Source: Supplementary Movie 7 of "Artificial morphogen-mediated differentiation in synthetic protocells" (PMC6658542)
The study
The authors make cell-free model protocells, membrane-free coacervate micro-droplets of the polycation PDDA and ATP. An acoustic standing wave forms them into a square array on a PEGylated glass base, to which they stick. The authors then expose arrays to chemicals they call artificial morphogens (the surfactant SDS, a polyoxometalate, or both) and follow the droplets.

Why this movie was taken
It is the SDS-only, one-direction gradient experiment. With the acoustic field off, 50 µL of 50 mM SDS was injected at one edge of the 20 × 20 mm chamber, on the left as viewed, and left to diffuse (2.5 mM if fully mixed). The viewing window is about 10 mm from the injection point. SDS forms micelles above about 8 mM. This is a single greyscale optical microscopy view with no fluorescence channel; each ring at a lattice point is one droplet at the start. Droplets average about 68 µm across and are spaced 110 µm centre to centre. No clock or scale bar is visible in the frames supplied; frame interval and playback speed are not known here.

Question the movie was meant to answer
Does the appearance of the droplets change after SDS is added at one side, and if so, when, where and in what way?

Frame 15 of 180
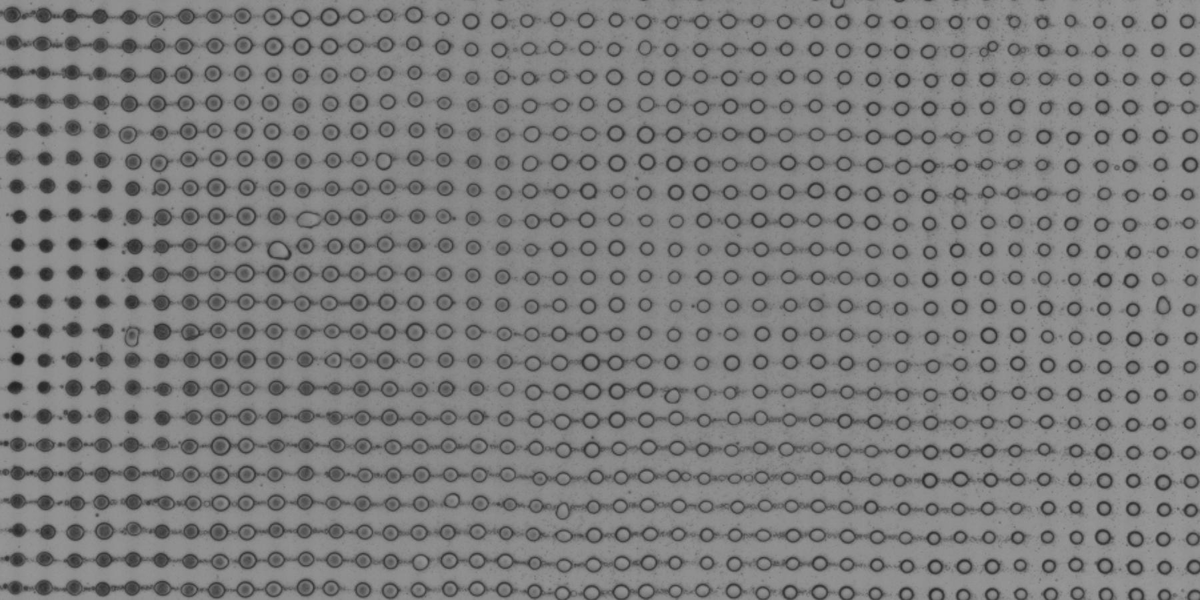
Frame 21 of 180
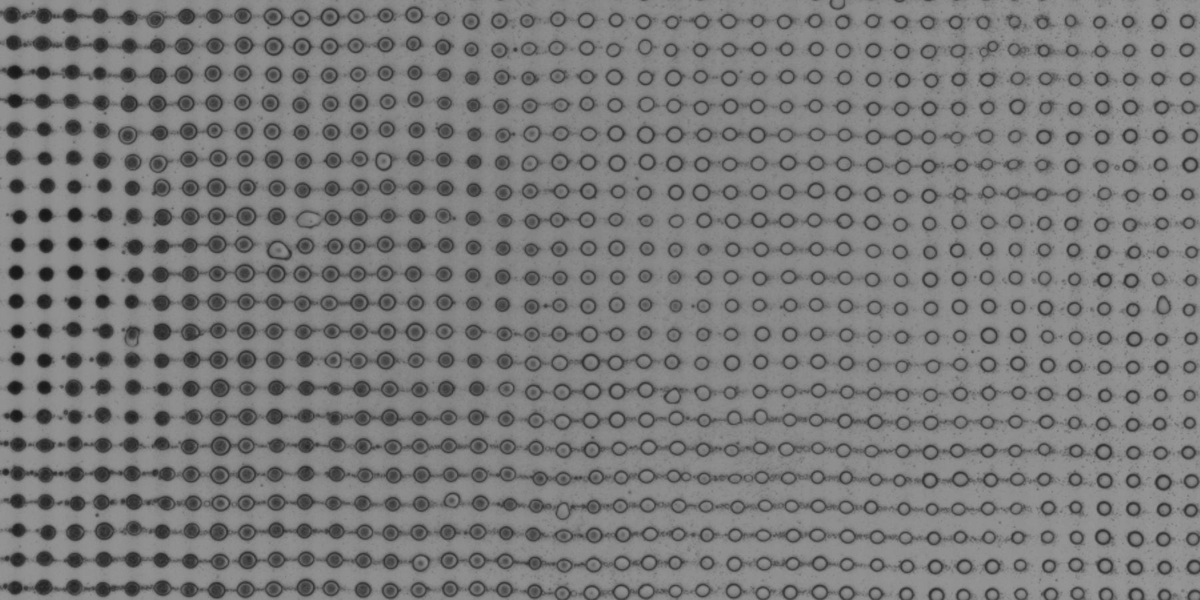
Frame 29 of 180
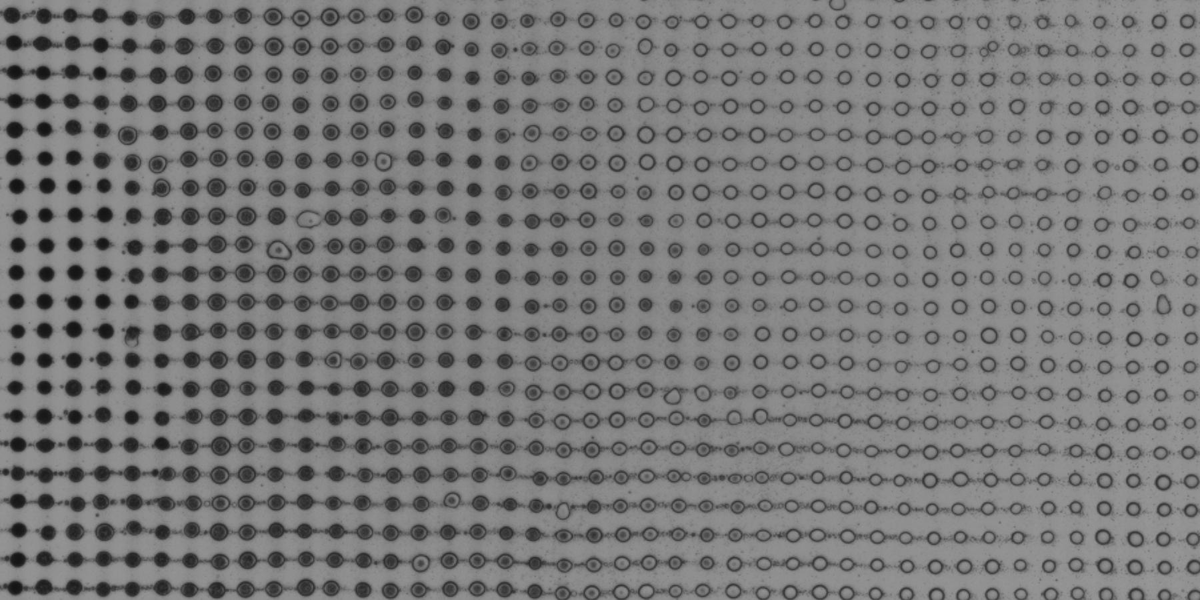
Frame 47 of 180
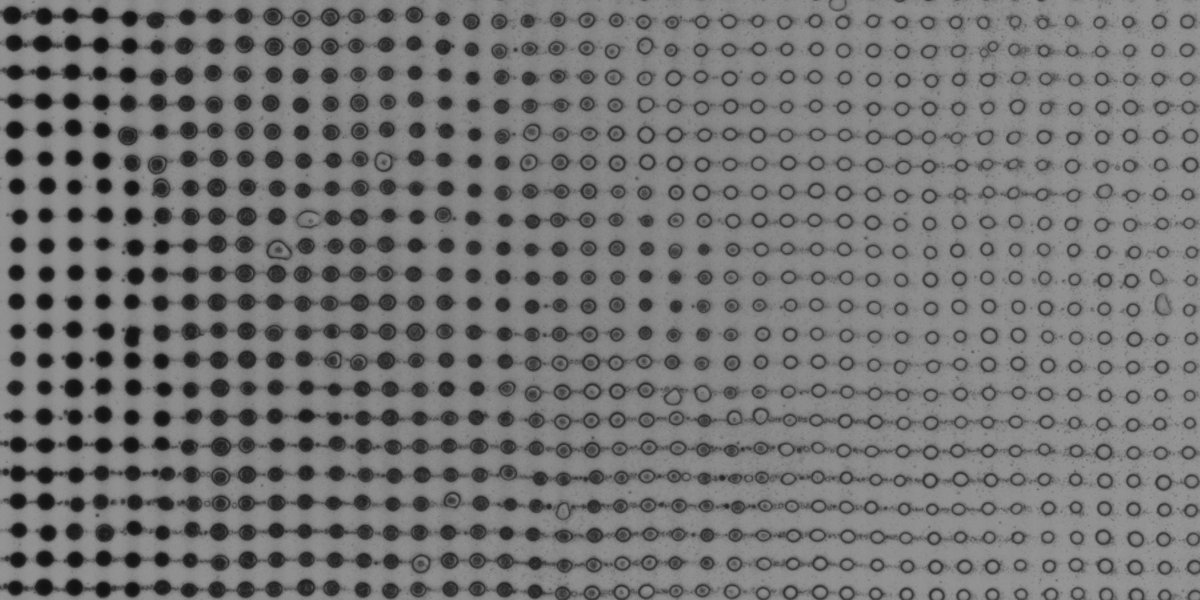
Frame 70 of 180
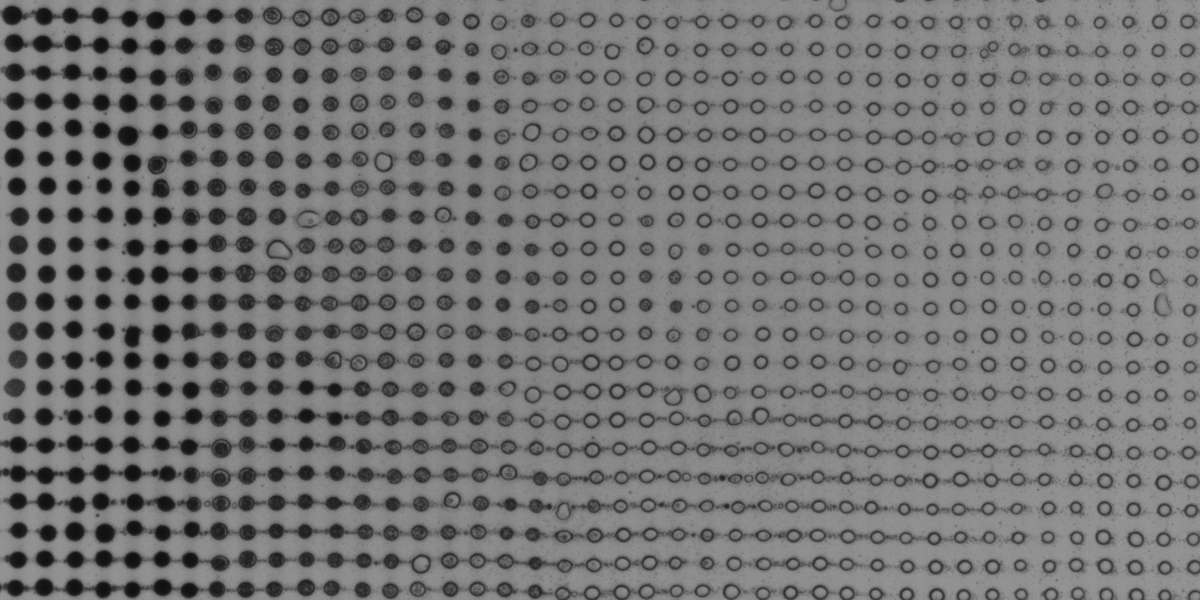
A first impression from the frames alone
Early clouding reverses: haze becomes mottle, then a few specks or a clear ring. The frames show clouded droplets turning mottled and then, in many larger ones, clearing to a few specks or an apparently empty ring. Distance from the source alone would predict steady darkening. Coarsening of a fine PDDA-surfactant dispersion explains the mottle. The empty rings also suggest redissolution. A brief first dose carried by injection flow is one possible cause. Another is that ATP displaced from droplets nearer the source diffuses inward and helps restore the PDDA/ATP coacervate, acting as a long-range inhibitor of SDS. Both causes are inference.

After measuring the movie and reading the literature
Surfactant-clouded droplets turn clear again, mid-array
In one movie, 187 of 429 droplets that surfactant had clouded, mostly in the middle of the array, lost over half of that haze and 107 of them became clear inside again; this fits a first exposure that rose and then fell, but surfactant levels and flow were not measured.

The missing tests come first. There is one SDS-only gradient movie, with no SDS or ATP label over time, no flow measurement and no filmed exposure to uniform low SDS. The cause is therefore inferred.

What is seen is clear. SDS fills droplets with smooth haze from the left. In the middle, the haze stops deepening around frame 40, turns to mottle, and fades. Of 429 clouded droplets, 187 lost over half of the haze; 242 did not, including all droplets nearest the source. Of the 187, 107 became clear inside (91 to the end) and 65 darkened again. In 85 reversed droplets of columns 19-25, whole-droplet optical density returned to 0.98 of the start, so the visible scattering material had gone. Recovery is not proven complete: rim contrast fell to about three quarters of its starting value, though it also fell where droplets never clouded. Larger droplets kept less haze (Spearman about -0.46), but only four of nine columns were individually significant, and larger droplets had also clouded less.

The order of events is the best clue to cause. Among 178 reversing droplets, early and late clouders peak together, and the last to cloud clear first. Fixed-age maturation predicts otherwise, though ageing that is faster at low dose survives. ATP spreading from the left should act on near columns first; it does not. A rise and fall in SDS outside the droplets fits better. A rim-fading front crosses the far columns at about 28 micrometres per second (interval), too fast for diffusion, and the paper's diffusion-only simulation leaves the far half almost free of SDS. Flow probably brought a first dose, later diluted or taken up. Later re-darkening requires a second, slow rise as well. The first reader's pulse idea is favoured and its ATP idea is not. Sustained SDS above the micelle threshold gave no reversal in 0 of 25 droplets (Movie 5), and uniform low SDS ends as rings.

The paper already plots the recovery. Supplementary Fig. 18b shows native droplets falling to 41% near 200 s and returning to 54%, matching frame 40; Fig. 2h,i show the boundary retreating. The text read describes a progressive sequence and droplets 'unchanged' at low SDS. Reversible multi-compartment droplets are known in a silk system and transient vacuoles in an electric field. What remains is droplet-level detail, a mismatch between plot and prose, and a caution that this gradient was probably neither purely diffusive nor monotonic.

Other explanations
1. Intrinsic ageing (coarsening and expulsion) without SDS withdrawal. For: haze becomes mottle then specks; vacuoles grow, fuse and are released in another coacervate; uniform low SDS ends as rings and its time course was never filmed. Against: a fixed lifetime predicts slope +1 on onset; measured -0.07 and -1.33. A lifetime that shortens at low dose is not excluded, but must coincidentally give synchronous peaks. 20%.
2. ATP released nearer the source restores droplets (first reader). For: left-hand vesicles lose ATP; central droplets are bright in TNP-ATP at 30 min. Against: far droplets clear first and the change is near-simultaneous over about 2 mm. No ATP time course exists. 5%.
3. Upstream depletion of SDS by PDDA and droplets, without flow. For: the simulation ignores binding; smaller droplets keep more haze. Against: arrival faster than diffusion. Likely contributor; alone 10%.
4. Artefact (focus, light, scaling). For: rim contrast drifts even in unclouded columns, so slow focus change is possible. Against: neighbours differ, left darkens while middle clears, shift <1 px, columns 28-34 (n=61) do not cloud in the median. 3%.
5. Scatterers out of focus. Against: whole-droplet OD returns to 0.98 in 85 droplets. There is no z-stack, so single specks are not excluded.
6. Clear rings are single-lumen vesicles, not native coacervate. Against: Fig. 2e TNP-ATP fills droplets there at 30 min. For: some have bright rims or patches, and rims thin in the movie. Fig. 2e is an end point, so identity of the same droplets is untested. 2%.

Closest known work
PMC6658542 (source; opened): nearest. Plots the population dip and recovery for this experiment.
PMC9306657 (opened in passages): nearest other paper. Alginate/silk droplets go reversibly between homogeneous droplet, multi-compartment droplet and vesicle by pH. Same: a multi-compartment state returns to a homogeneous droplet. Differs: pH and silk, no surfactant, no gradient; it calls surface-active routes 'essentially irreversible'.
PMC4756681 (opened in passages): polylysine/DNA droplets in an electric field grow, fuse and expel vacuoles; this stops with the field. Same: transient vacuolation. Differs: stimulus and seconds-long cycles.
PMC5059748 (abstract only): coacervate arrays in a reactant gradient; no clouding reversal in the abstract. PMC12447037 (abstract only): reversible surfactant-mixture droplets; different system.
Left as new: only droplet-level detail of a recovery already plotted: synchronous peak, far-first clearing, and a size trend.

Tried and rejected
Rejected or weakened: drift and illumination; fixed-age maturation by regression of peak and half-clear frame on onset, which does not exclude dose-dependent ageing; loss of scatterers only from the measured centre, by whole-droplet OD; interior-window bias in the size effect, by a fixed centre disc; ATP feedback, by clearing order. 
Went against my reading or gave nothing: rim contrast not restored and drifting in unclouded columns; size trend significant in only 4 of 9 columns and tied to a lower peak; no reversal in Movie 5 or visibly in Movie 10. 
Not done: flow measurement, speck counting. No tool calls remain to add them. Five literature searches beyond the one locating the source found no surfactant-pulse reversal in PDDA/ATP droplets; these match words in titles and abstracts of open papers only.

